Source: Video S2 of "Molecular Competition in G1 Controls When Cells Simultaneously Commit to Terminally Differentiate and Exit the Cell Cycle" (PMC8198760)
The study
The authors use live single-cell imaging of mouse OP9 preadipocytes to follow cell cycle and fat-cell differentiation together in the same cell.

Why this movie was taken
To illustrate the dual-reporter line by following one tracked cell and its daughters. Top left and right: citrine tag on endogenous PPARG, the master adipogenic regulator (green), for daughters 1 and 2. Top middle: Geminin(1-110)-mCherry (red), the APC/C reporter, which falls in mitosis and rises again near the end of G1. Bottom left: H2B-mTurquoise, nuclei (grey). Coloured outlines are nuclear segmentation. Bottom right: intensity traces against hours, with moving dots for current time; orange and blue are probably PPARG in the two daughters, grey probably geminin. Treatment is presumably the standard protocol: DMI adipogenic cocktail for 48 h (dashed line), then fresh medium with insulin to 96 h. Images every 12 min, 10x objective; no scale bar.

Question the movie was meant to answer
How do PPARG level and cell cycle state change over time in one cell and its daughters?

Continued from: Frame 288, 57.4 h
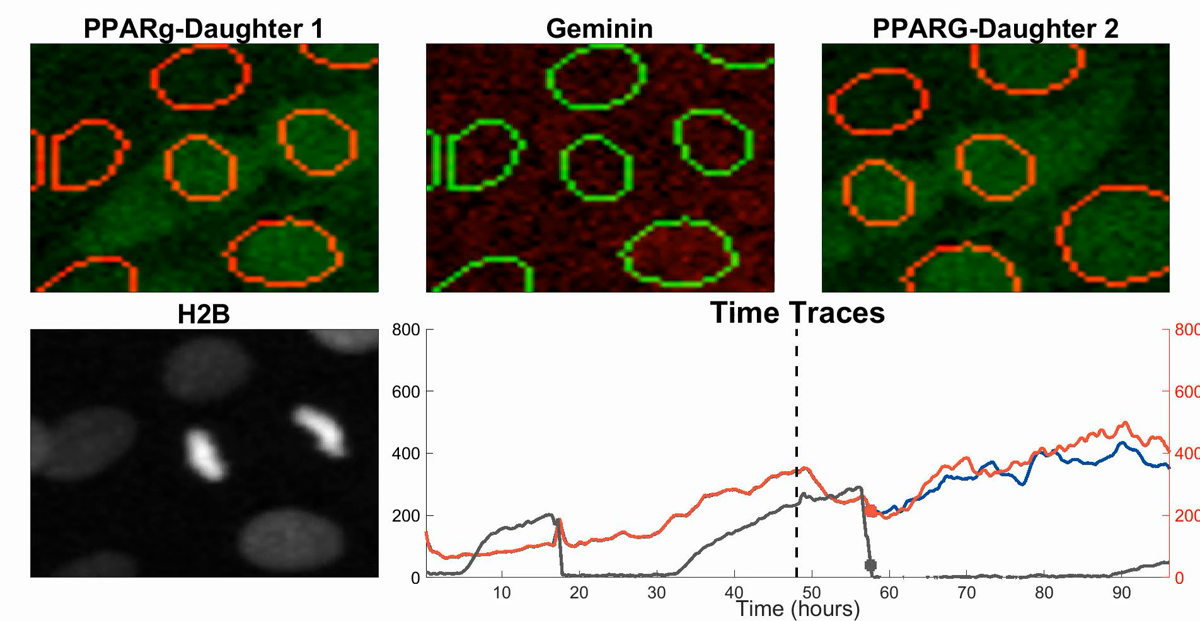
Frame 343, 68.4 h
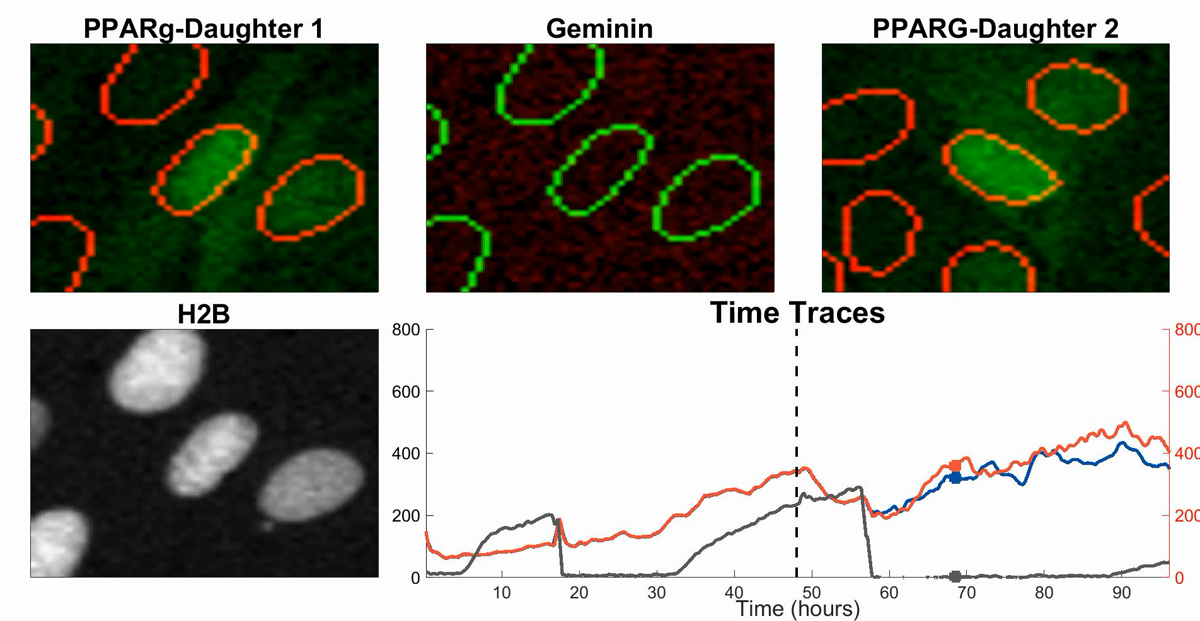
Both daughters rebuild PPARG without the full cocktail, which suggests the adipogenic programme has begun to sustain itself. After division, their chromatin decondenses and PPARG signal concentrates in the nuclei again, as expected when nuclear envelopes re-form and import resumes. The traces still sit near 190–225 units until about 61 h, while the nuclei expand. They then climb steeply, daughter 2 to about 355 and daughter 1 to about 305 by 66.6 h, and slow to about 360 and 320 at 68.4 h, close to the level at withdrawal. Neither nucleus becomes small enough to explain this: the total per nucleus rises by about half after 61 h, so it is real accumulation. PPARG–C/EBPα feedback is the likely driver, though insulin or residual glucocorticoid could help. The sisters rise almost in parallel, consistent with a shared inherited state.

Geminin, apparently tracked in daughter 1, has stayed at background for nearly 11 h. The previous geminin-negative phase lasted 15 h, so this could be G1 or early exit. Daughter 2's cycle state is not shown.

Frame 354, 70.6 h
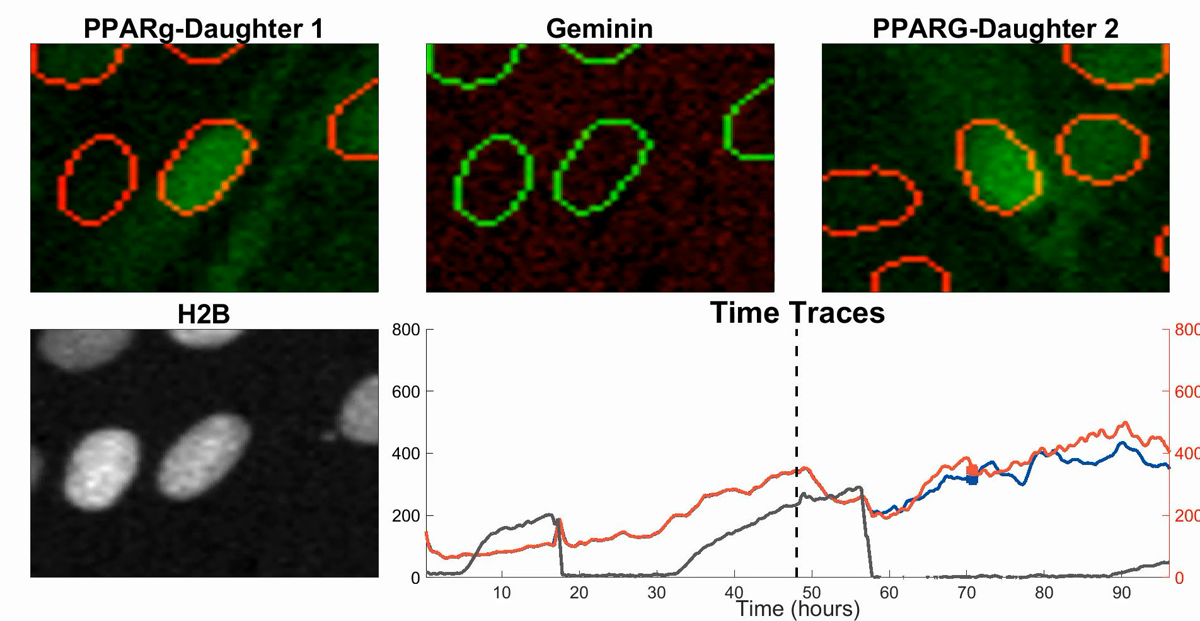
Both daughters have moved from a steep PPARG build-up to a plateau near the level at cocktail withdrawal. Synthesis and the protein's known rapid turnover are probably close to balance, even without full cocktail. Daughter 2, the higher of the two, rises from about 360 to 385 units by 69.8 h and slips to about 345, while daughter 1 stays near 320. Daughter 2's nucleus widens by about a tenth as its PPARG dips, so its total barely changes and the dip is mostly dilution by nuclear spreading, not loss of protein. The gap briefly widens and then shrinks to about 30 units, so it does not show diverging fates.

Geminin in daughter 1 remains at background about 13 h after division, still within the previous 15 h gap, so cell-cycle exit cannot yet be inferred.

A neighbour carries a small H2B body that touches its nucleus and separates again as the cell moves, probably a micronucleus. Another neighbour approaching daughter 1 is nearly PPARG-negative, so the population remains mixed.

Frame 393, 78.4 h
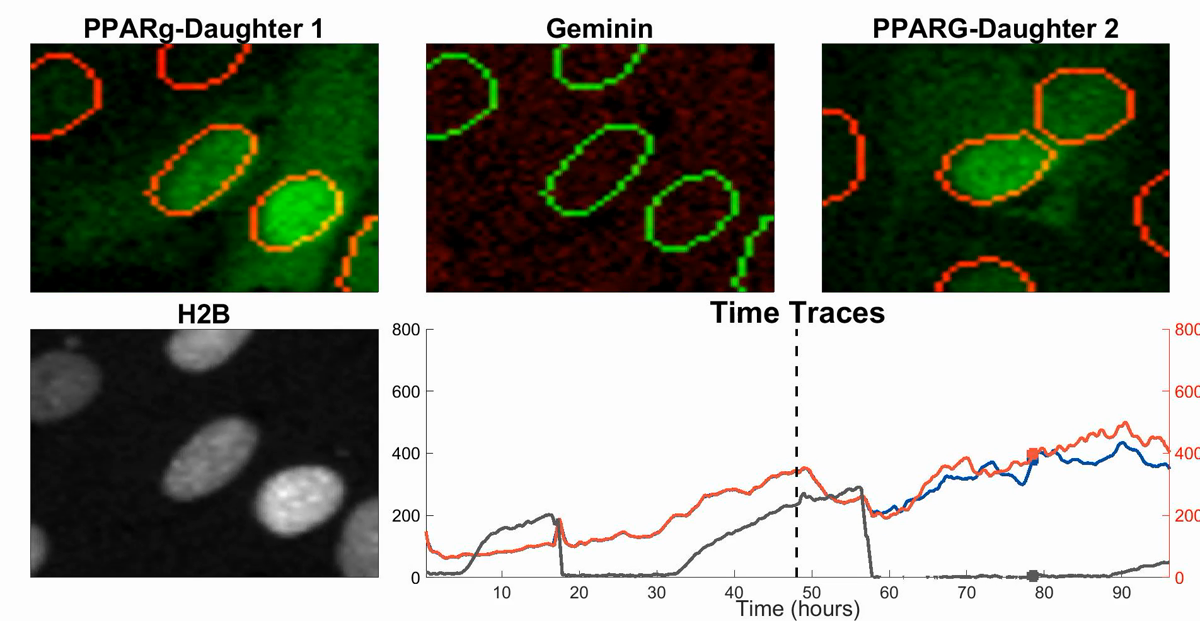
Both daughters carry PPARG past its level at cocktail withdrawal, strengthening the case that the programme now sustains itself, with insulin as possible support. Daughter 2 holds near 335–345 units until about 74 h, then rises to about 400 in a nucleus that does not shrink, so its total PPARG grows. Daughter 1's trace swings more, to about 370 by 73 h, down to about 300 at 77 h and back to about 380. Its nuclear interior changes far less than that, while the outline around the nucleus loosens and tightens with no matching change in H2B area, so most of this swing is probably not made or lost PPARG. A very bright neighbour also arrives beside it just as the trace recovers. Daughter 1's total therefore looks roughly steady while daughter 2 gains.

Geminin in daughter 1 stays at background about 21 h after division, now exceeding the previous 15 h gap. APC/C therefore remains active, and lasting exit becomes more plausible, though a longer G1 is still possible.

That geminin-negative neighbour has even brighter nuclear PPARG, while others remain low, so progress stays uneven. Its brighter cytoplasm may partly reflect a thicker cell or autofluorescence. Daughter 2's nucleus meanwhile turns, elongates and meets a neighbour's.

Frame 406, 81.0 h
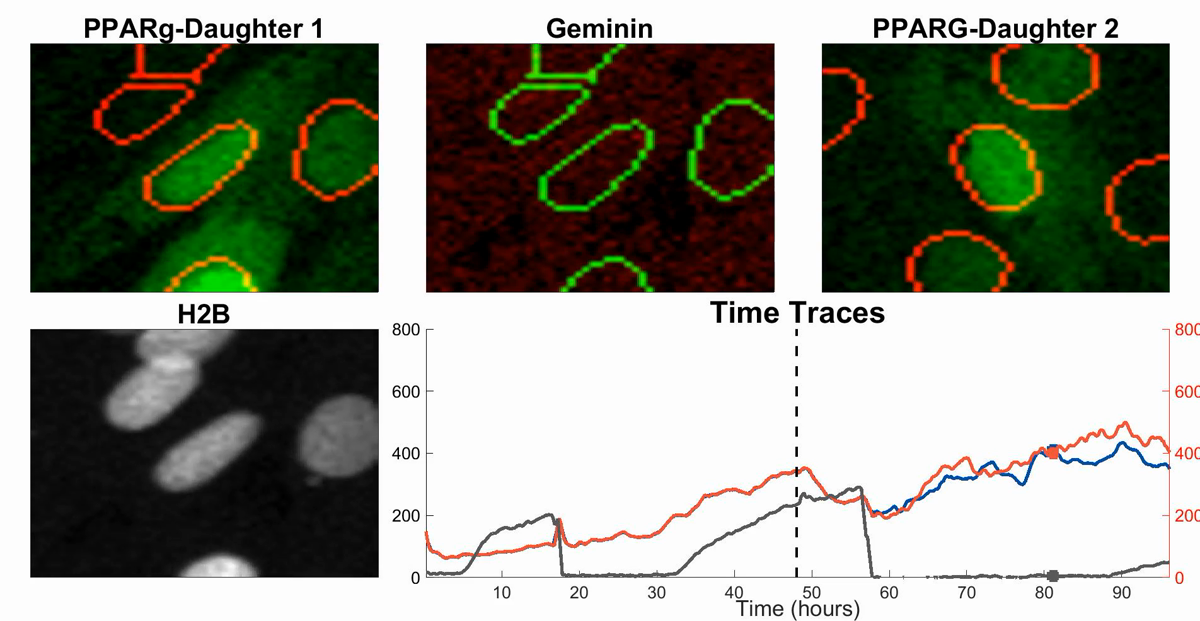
Both daughters read PPARG near 400–410 units, above its level at cocktail withdrawal, with almost no difference between them. In daughter 2 both the level and the total per nucleus are steady, so synthesis and degradation are probably close to balance.

Daughter 1 reaches the same level by a different route. Its nucleus narrows by nearly a fifth and lengthens, as if squeezed sideways by cytoskeletal tension or crowding, and its PPARG brightens by about as much, so the total per nucleus hardly changes. The squeeze probably concentrates existing PPARG, and the sisters' apparent convergence is not evidence that daughter 1 has caught up in synthesis.

Daughter 2 keeps its high PPARG after its nucleus separates from the neighbour's by 79.6 h and turns into a more upright oval. Nearby, two low-PPARG nuclei partly overlap, while the strongly PPARG-positive cell moves away from daughter 1, so the population stays mixed and motile.

Geminin remains at background in daughter 1 almost 24 h after division. APC/C is still active, but a long G1 and lasting exit remain indistinguishable.

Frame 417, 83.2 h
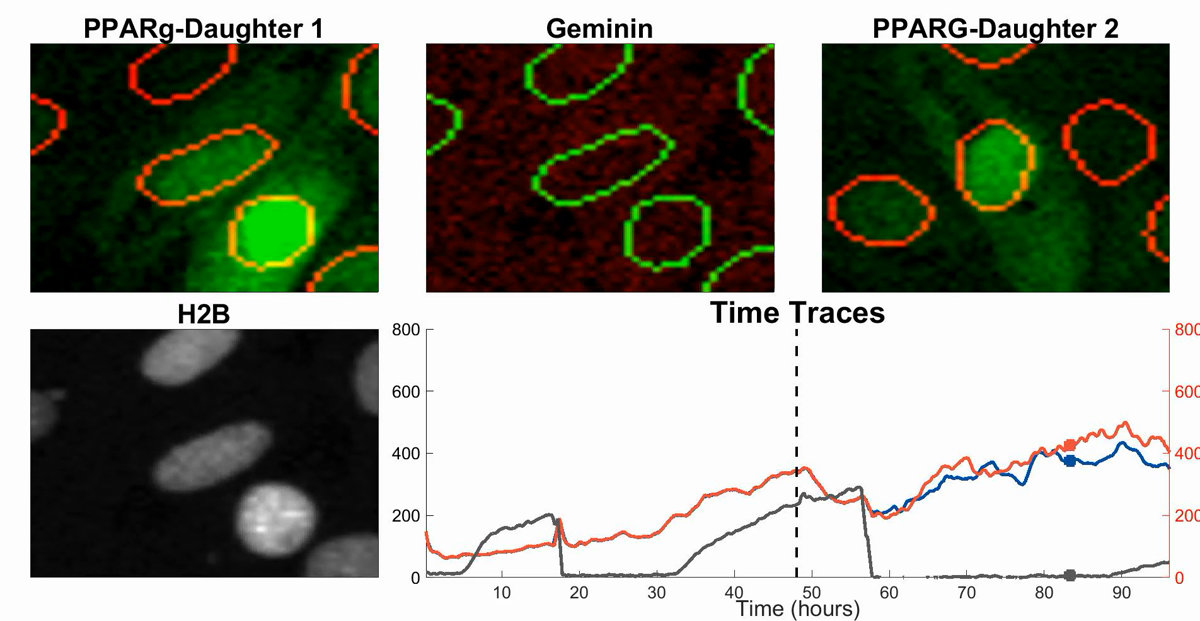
Both daughters keep PPARG well above its level at cocktail withdrawal, but their traces separate to about 425 units in daughter 2 and 375 in daughter 1. The gap opens as daughter 1's nucleus relaxes and widens again by about a tenth, which dilutes its PPARG at an almost unchanged total. Daughter 2's nucleus becomes slightly smaller, which helps raise its level. The separation therefore says more about nuclear shape than about diverging synthesis in these two hours. Daughter 1's H2B also looks dimmer, but other nuclei in view dim too as a very bright neighbour enters, so that is display scaling.

The strongly PPARG-positive cell reverses course and migrates back beside daughter 1. Its PPARG is concentrated in a compact, round nucleus with bright H2B foci. Retained nuclear PPARG and absent geminin argue against early mitosis; it is probably further along in differentiation. The two low-PPARG nuclei that overlapped separate by 82.8 h.

Geminin stays at background in daughter 1 about 26 h after division, so APC/C remains active, but this still does not prove permanent exit.

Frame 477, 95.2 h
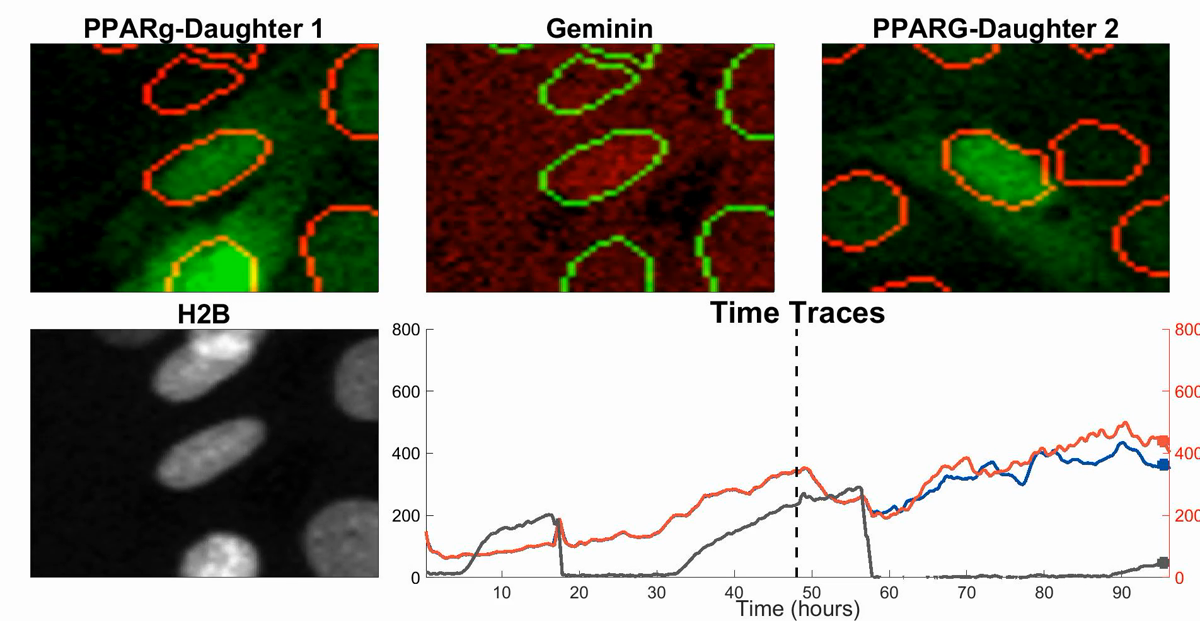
Daughter 1, the sister with less PPARG, appears to be re-entering the cell cycle. Geminin leaves background near 88–89 h and reaches about 48 units by 95.2 h, now standing out in its nucleus while neighbouring nuclei stay near background, so APC/C is being shut off. It does so with PPARG near 400 units, about twice the level at its mother's last S-phase entry. The geminin-negative phases now run about 5, 15 and 31 h, so G1 has lengthened each cycle. Geminin gains only about 6 units per hour, against more than 20 at the last onset, which may mean APC/C is only partly inhibited; S-phase entry is likely but unproven.

The traces peak near 500 units in daughter 2 and 435 in daughter 1 around 90 h, then ease to about 440 and 365. Daughter 1's nucleus narrows toward 90 h and widens afterwards with little change in total PPARG, so its peak and decline are mostly shape. Daughter 2's total rises by about a tenth or more and then holds, so the real gain is in the sister whose cycle state is not shown. These levels may still lie below the threshold for permanent exit. The strongly PPARG-positive neighbour stays geminin-negative, which fits that guess. Another neighbour's brighter nucleus slides over an adjacent one from 87.2 h, probably from crowding.

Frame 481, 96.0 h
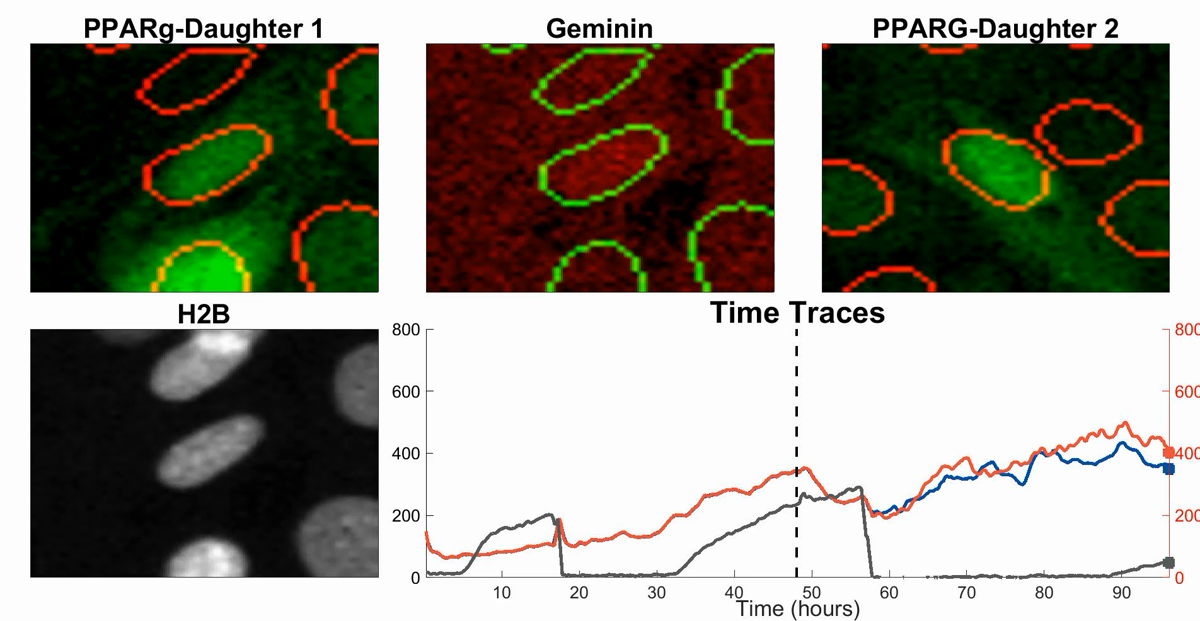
Both daughters end the movie still making PPARG, but with its level slipping. Daughter 2 falls steadily from about 440 to 405 units and daughter 1 from about 365 to 350, roughly the level at cocktail withdrawal. Daughter 1's nucleus keeps its size and oval shape, so its small dip is not dilution, but it lies within the usual fluctuation. Daughter 2's nucleus widens slightly, so part of its fall may be. Daughter 2 has lost only about a fifth since its peak near 90 h, far less than rapid turnover would remove if synthesis had stopped. Feedback probably still supports PPARG.

Geminin stays near 48 units in daughter 1. At the pace of the previous S/G2 it should have gained about 12 units, so this weakly supports only partial APC/C inhibition and leaves S-phase entry unproven.

Across this lineage, PPARG rises severalfold through two recorded divisions while G1 lengthens. The daughter seen turning geminin on again is the one with the lower PPARG. Neither permanent exit nor mature adipocyte fate is established by 96 h, and daughter 2's cycle state remains unknown.

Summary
OP9 preadipocytes run two competing programmes: adipogenic signals build PPARG, while cell-cycle signals shut off APC/C so that geminin accumulates. The lineage apparently starts just after mitosis, and PPARG concentration falls to about 65 units by 3 h because the nucleus spreads. Geminin rises from 5 h and is destroyed at division near 17.4 h. PPARG concentration stays low, apart from a metaphase spike in the rounded cell, although the amount per nucleus more than doubles. After a 15 h geminin-negative phase, PPARG begins climbing near 30 h and geminin follows near 32.5 h. Both continue rising until cocktail withdrawal at 48 h, when PPARG is about 345 units. PPARG then falls to about 245 by 53 h, close to half of it by dilution in a growing nucleus, and the cell divides near 57 h. Both daughters rebuild PPARG from about 61 h, probably through PPARG–C/EBPα feedback supported by insulin. Daughter 2 peaks near 500 units at 90 h and ends at about 405; daughter 1 peaks near 435 and ends at about 350. Daughter 1's total is roughly flat from about 73 h and its later swings follow nuclear shape and outline, while daughter 2's total keeps growing until about 88 h. Daughter 1 holds geminin low for about 31 h, then raises it slowly from 88–89 h.

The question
For this lineage the movie answers the question partly. PPARG rises severalfold, from about 65–80 units in the first cycle to 350–405 at 96 h, but not steadily: it spikes at 17.2 h, dips after withdrawal and recovers in both daughters. PPARG and geminin rise together from 33.8 to 48 h, so increasing PPARG did not stop that cycle. The daughter that turns geminin on again is the one with less PPARG. The frames at 33.8, 49.4, 57.4, 78.4 and 96.0 h show this best, with the traces supplying the timing. Which trace belongs to which daughter follows from nuclear brightness, which matches the higher trace in daughter 2 and the lower in daughter 1. Daughter 2's cycle state is not shown, daughter 1's S-phase entry is unproven, and neither permanent exit nor mature fat is demonstrated. One lineage cannot show that PPARG causes cell-cycle slowing.

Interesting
1. S/G2/M doubles from about 12 to 24 h as PPARG rises. PPARG might slow replication or mitotic entry, but crowding, cocktail or DNA damage could too; thin H2B threads after the first two divisions hint at chromatin bridges. The lengthening is clear in this cell; its cause is unknown. Combine PPARG knockdown with PCNA imaging and γH2AX staining, in cells with and without cocktail.

2. PPARG falls after withdrawal, then recovers in both daughters. In the paper's other movie, a cell that keeps geminin and CDK2 signals low after its last division shows a similar fall and recovery after its dashed line, presumably withdrawal, so division is not needed for it. In other OP9 work, cells that have passed a PPARG threshold keep raising it after the stimulus is removed at 48 h, and those below it drop back (PMC9721491). Feedback may be partly established here, with insulin supporting recovery; I am moderately confident. Remove insulin and deplete C/EBPα.

3. Daughter 1 accumulates geminin late and slowly, while its total PPARG has plateaued and its sister's is higher. The lower level may leave room for hesitant cycle entry with APC/C partly inhibited, or reporter expression may have changed. The rise is fairly certain, its meaning is not. Show geminin for daughter 2, add a CDK2 sensor and EdU, stain p21, and image beyond 96 h to see whether each sister divides or exits.

